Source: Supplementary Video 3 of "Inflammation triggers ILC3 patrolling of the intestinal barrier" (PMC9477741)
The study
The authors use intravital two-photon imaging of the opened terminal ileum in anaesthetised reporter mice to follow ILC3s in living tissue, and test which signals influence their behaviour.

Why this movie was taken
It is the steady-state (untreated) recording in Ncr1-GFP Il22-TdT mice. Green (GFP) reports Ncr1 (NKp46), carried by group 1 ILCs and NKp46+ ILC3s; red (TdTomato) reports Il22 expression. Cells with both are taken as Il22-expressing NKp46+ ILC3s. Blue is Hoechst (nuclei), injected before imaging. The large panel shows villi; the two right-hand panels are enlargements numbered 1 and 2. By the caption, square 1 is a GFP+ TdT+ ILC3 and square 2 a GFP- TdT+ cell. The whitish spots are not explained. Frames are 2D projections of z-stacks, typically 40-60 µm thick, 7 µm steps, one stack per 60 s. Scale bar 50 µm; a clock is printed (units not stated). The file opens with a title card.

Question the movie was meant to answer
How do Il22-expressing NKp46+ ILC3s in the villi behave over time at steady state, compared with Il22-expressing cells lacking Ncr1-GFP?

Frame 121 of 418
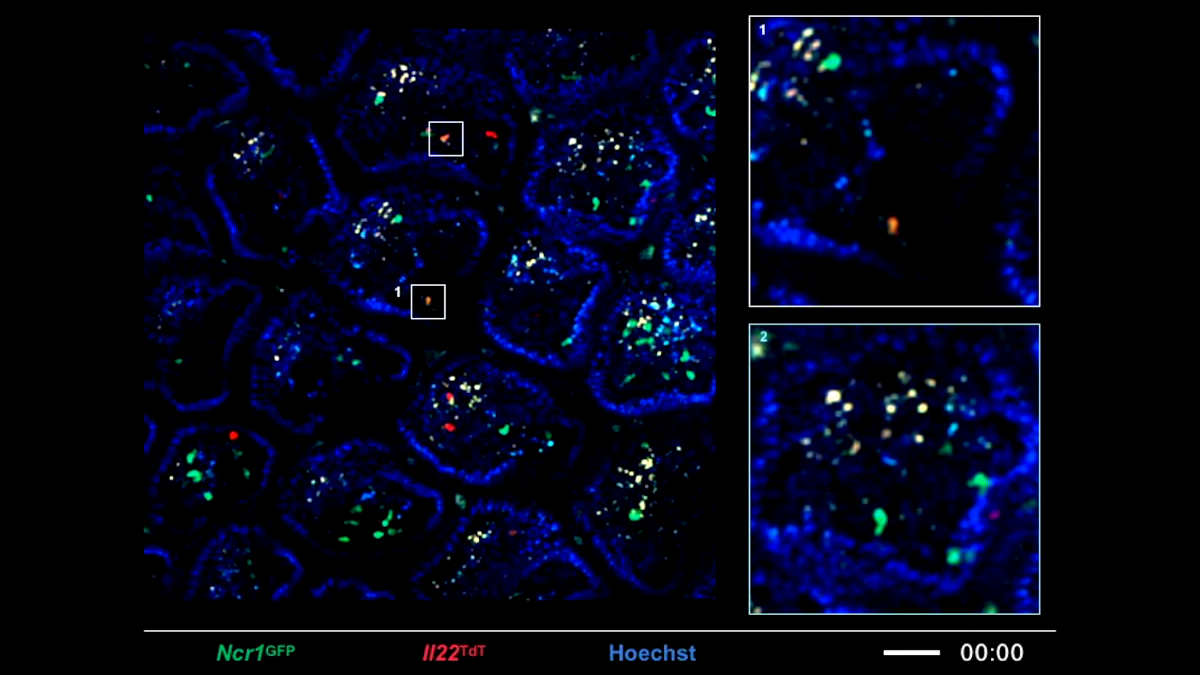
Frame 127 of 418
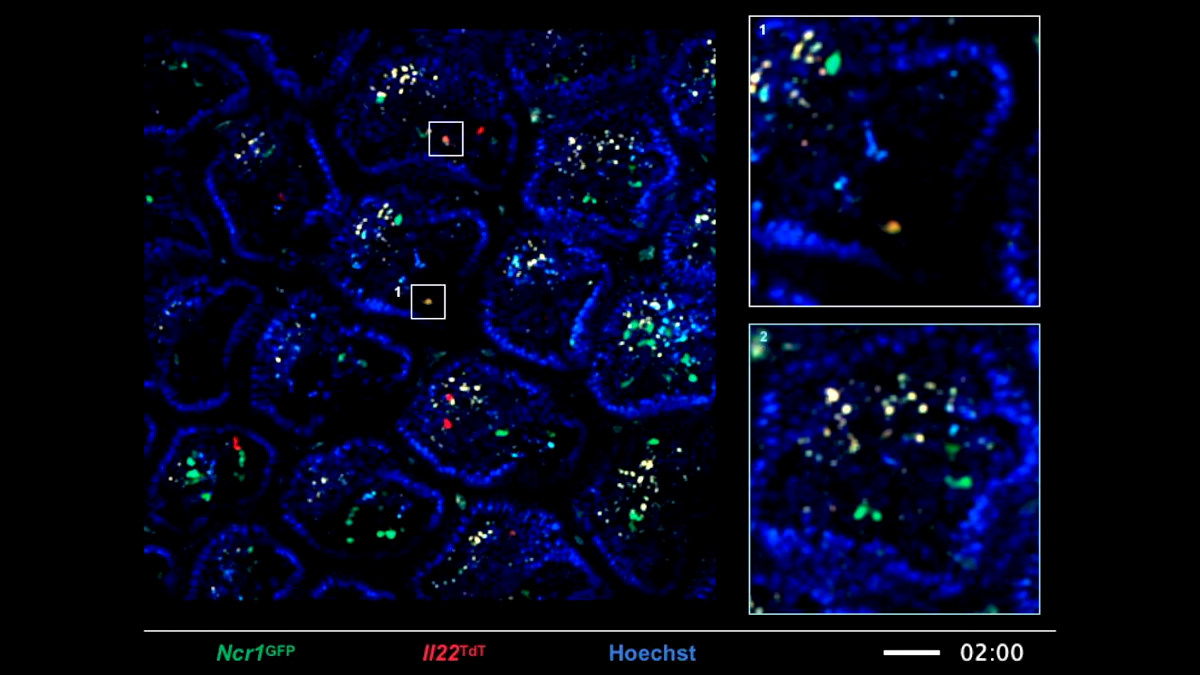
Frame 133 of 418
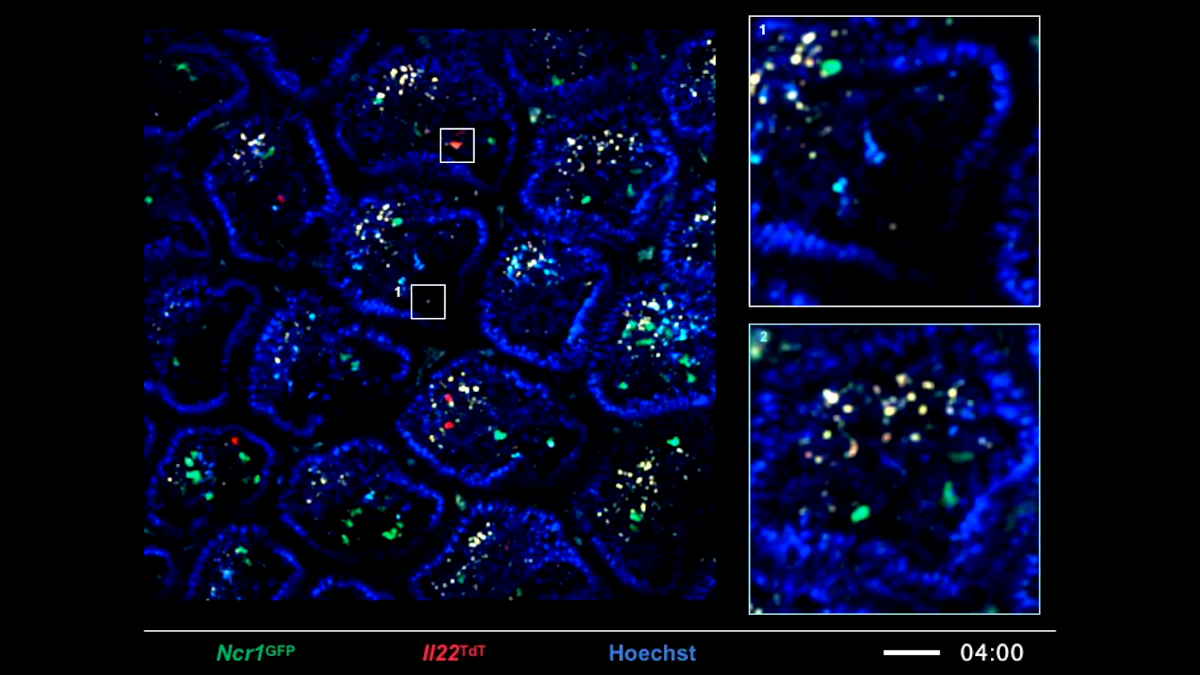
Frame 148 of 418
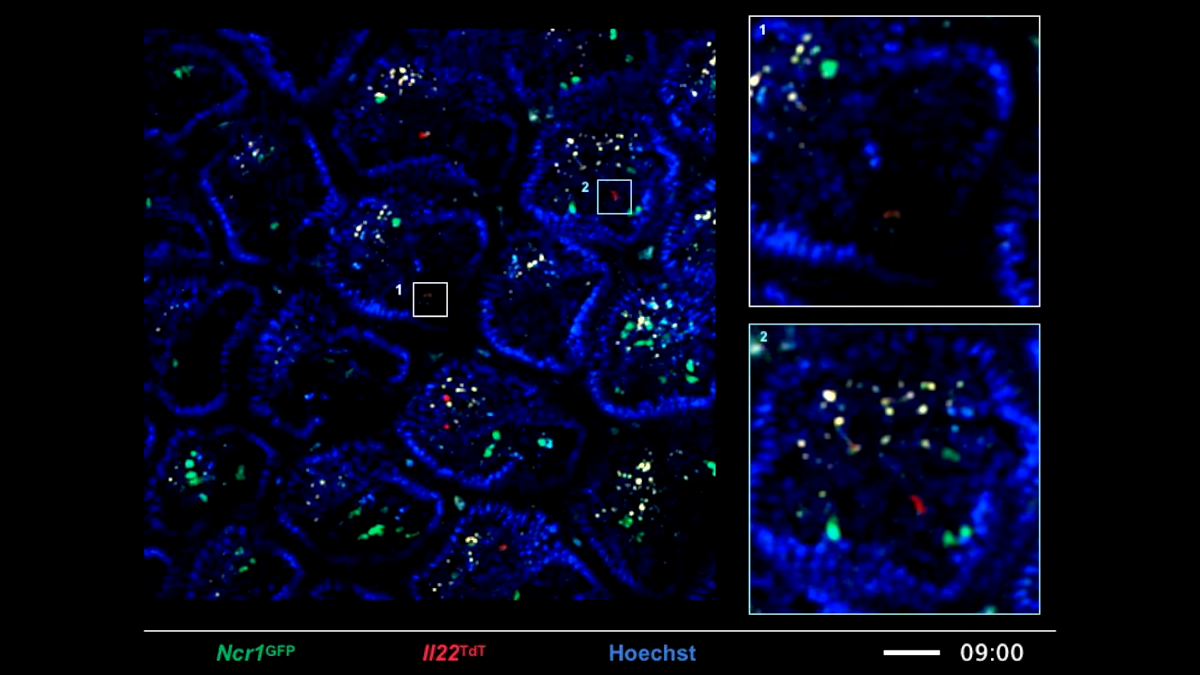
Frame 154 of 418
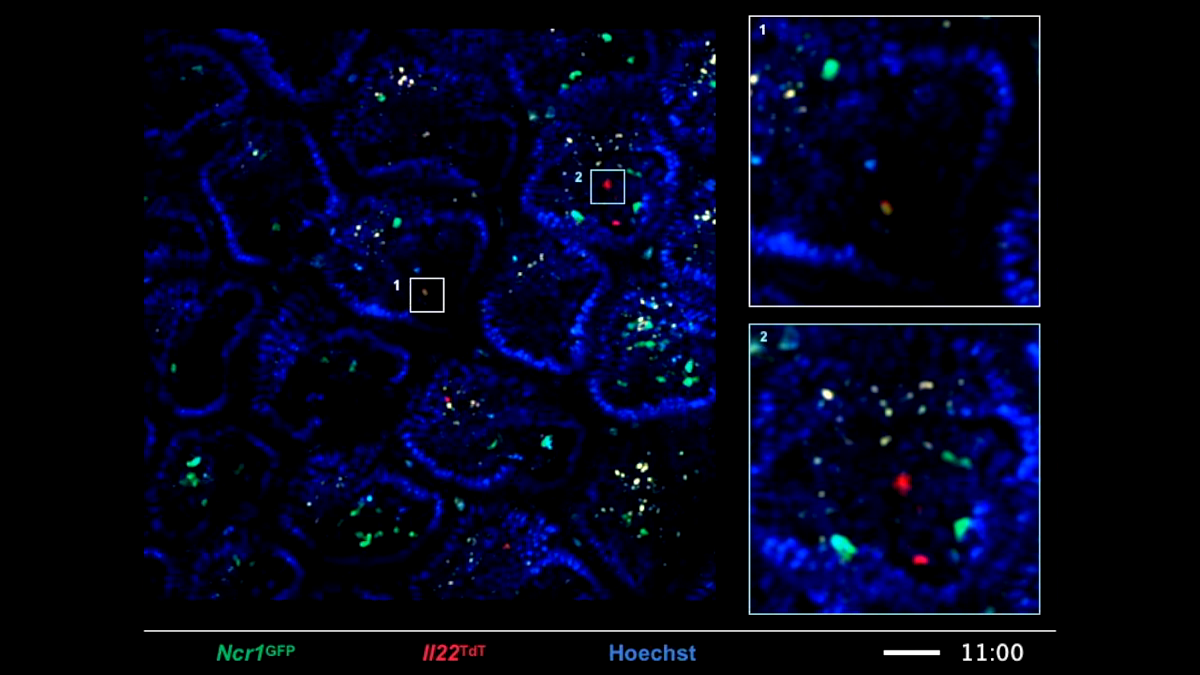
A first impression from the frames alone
A second boxed double-signal cell crawls at steady state, against the stated rule of poor motility. Seen: the cell holds for about two minutes, then elongates and crawls, about 23 µm net by 08:00, while the epithelial row stays in register. A TdTomato-only neighbour crawls nearby. Established: Ncr1-GFP with Il22-TdTomato defines an Il22-expressing NKp46+ ILC3 in this study. Inference: some NKp46+ ILC3s may switch between residence and crawling without added stimulation, so poor motility may be a state and not a fixed trait. Two cells stacked in depth remain possible.

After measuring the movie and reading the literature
One gut immune cell crawls within reported range
One immune cell in an untreated mouse gut really does crawl about 22 micrometres in eight minutes, but its average speed and stop time fall inside the spread the paper already plots for this cell type, so it breaks no rule.

The first reader saw something real, in 1 cell of 1 movie. The unnumbered boxed cell holds for two minutes, lengthens and travels right. Its centroid moves 21.9 µm net in eight one-minute steps, while the surrounding villus shifts by about one pixel and the whole field by about two. Green and red stay together: their centroids lie within 2.8 µm in every threshold pairing, and their ratio is far from that of TdTomato-only objects and of whitish spots. The authors appear to agree on identity, since Extended Data Fig 2f boxes a cell at this position in what looks like this field. Tests that could not be run come first: without z-slices and raw channels, one body carrying both reporters is inferred, not shown.

The meaning attached to it does not hold. The paper's rule is statistical: an average of about 3.4 µm/min, with arrest above 60%. By the paper's own definition this cell averages about 3 µm/min and is arrested in 50-62% of steps. Figs 2b and 2f show untreated cells up to about 6 µm/min, Fig 2e shows longer untreated tracks, and in Fig 2g more than half are not 'spot' tracks. From the plotted mean squared displacement, a move this large is expected in roughly 9-18% of untreated tracks (simple model, values read by eye).

Some measurements go the other way. Within this movie the cell is the fastest of 3 double-signal tracks and the only one to move 20 µm in eight minutes. Its straightness, 0.9, is above the steady-state values in Fig 1c, although those tracks are longer and from other mice. The two smallest steps fall first, with probability 0.036, but that was chosen after looking; having the first two steps slow has probability 0.36. My tracker also failed to show the paper's flagellin rise in double-signal tracks, so its small counts should not be used as frequencies.

A residence/crawling switch is therefore untested. It rests on two slow intervals and one 6.3 µm step, after which three of five steps are again below threshold. The track ends in a probable focus shift. No other released movie has this genotype untreated.

The nearest known work is the source paper, which already plots this spread; an ILC2 study reports a comparable pattern in another subset. I conclude that the movement is confirmed, is on the mobile side for this movie, and lies within the published distribution. Whether single cells switch state would need the complete set of tracks.

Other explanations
(a) Real residence/crawling switch: about 6%. For: pause, lengthening, then directed travel; 0.036 above. Against: the pause is two intervals; three of the five steps after the 6.3 µm step are below 3 µm/min (one track, eight steps). Tests needed: all per-cell tracks and a dwell-time analysis; neither is available here. Rival (a) can overlap with the best explanation.
(b) Two bodies stacked in depth, or an identity swap at 03:00, where the object becomes two-lobed and its area rises to 82-91 px from 56-58: about 5%. Test needed: z-slices, not released. Against: both lobes carry both signals and both centroids move together. For: the centroids separate by up to 2.8 µm with high thresholds.
(c) TdT-only cell carrying whitish material: about 5%. For: blue in the cell (B/G 0.82-1.18), grey specks nearby. Against: G/R 0.38-0.59 while moving; the authors box it as double positive. Test needed: unmixing of raw channels, not available.
(d) Drift or moving box: <1%.

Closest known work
PMC9477741 (source, opened): same cell type, genotype and condition, and apparently the same cell boxed in Extended Data Fig 2f; it reports mean, spread and track classes. Left as new: only whether one cell switches state within its track, which this movie cannot show.
PMC8415880 (opened, passages): intravital imaging of ILC2s; Peyer's patch ILC2s move at 3.98 µm/min uninfected and 6.43 after helminth infection; it cites about 2 µm/min for dermal ILC2s at baseline. Same pattern of modest baseline motility raised by stimulation; different subset and tissue.
Other hits were read as titles and openings only; none of them showed ILC3 tracking.

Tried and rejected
Tissue drift rejected. Red bleed-through as the source of green rejected by TdT-only objects. Reporter separation looked for and not found beyond 2.8 µm in projection. Takeover by the red neighbour rejected by eye. Replay rejected as replication.
Tracker comparison: TdT-only tracks are faster (Video 3, 7 tracks, median 4.11 µm/min), so the tracker does detect motion and reproduces the paper's direction. It did not reproduce the paper's flagellin rise for double-signal tracks: the printed Video 4 median, 2.13 µm/min over 8 objects including one caption artefact, is close to Video 3's 2.14 over 3. The double-signal class probably contains some whitish-spot mixtures, misses square 1, and is too small for frequencies. Its Video 4 scale assumed 62 px; the bar measures 61, a 2% difference.

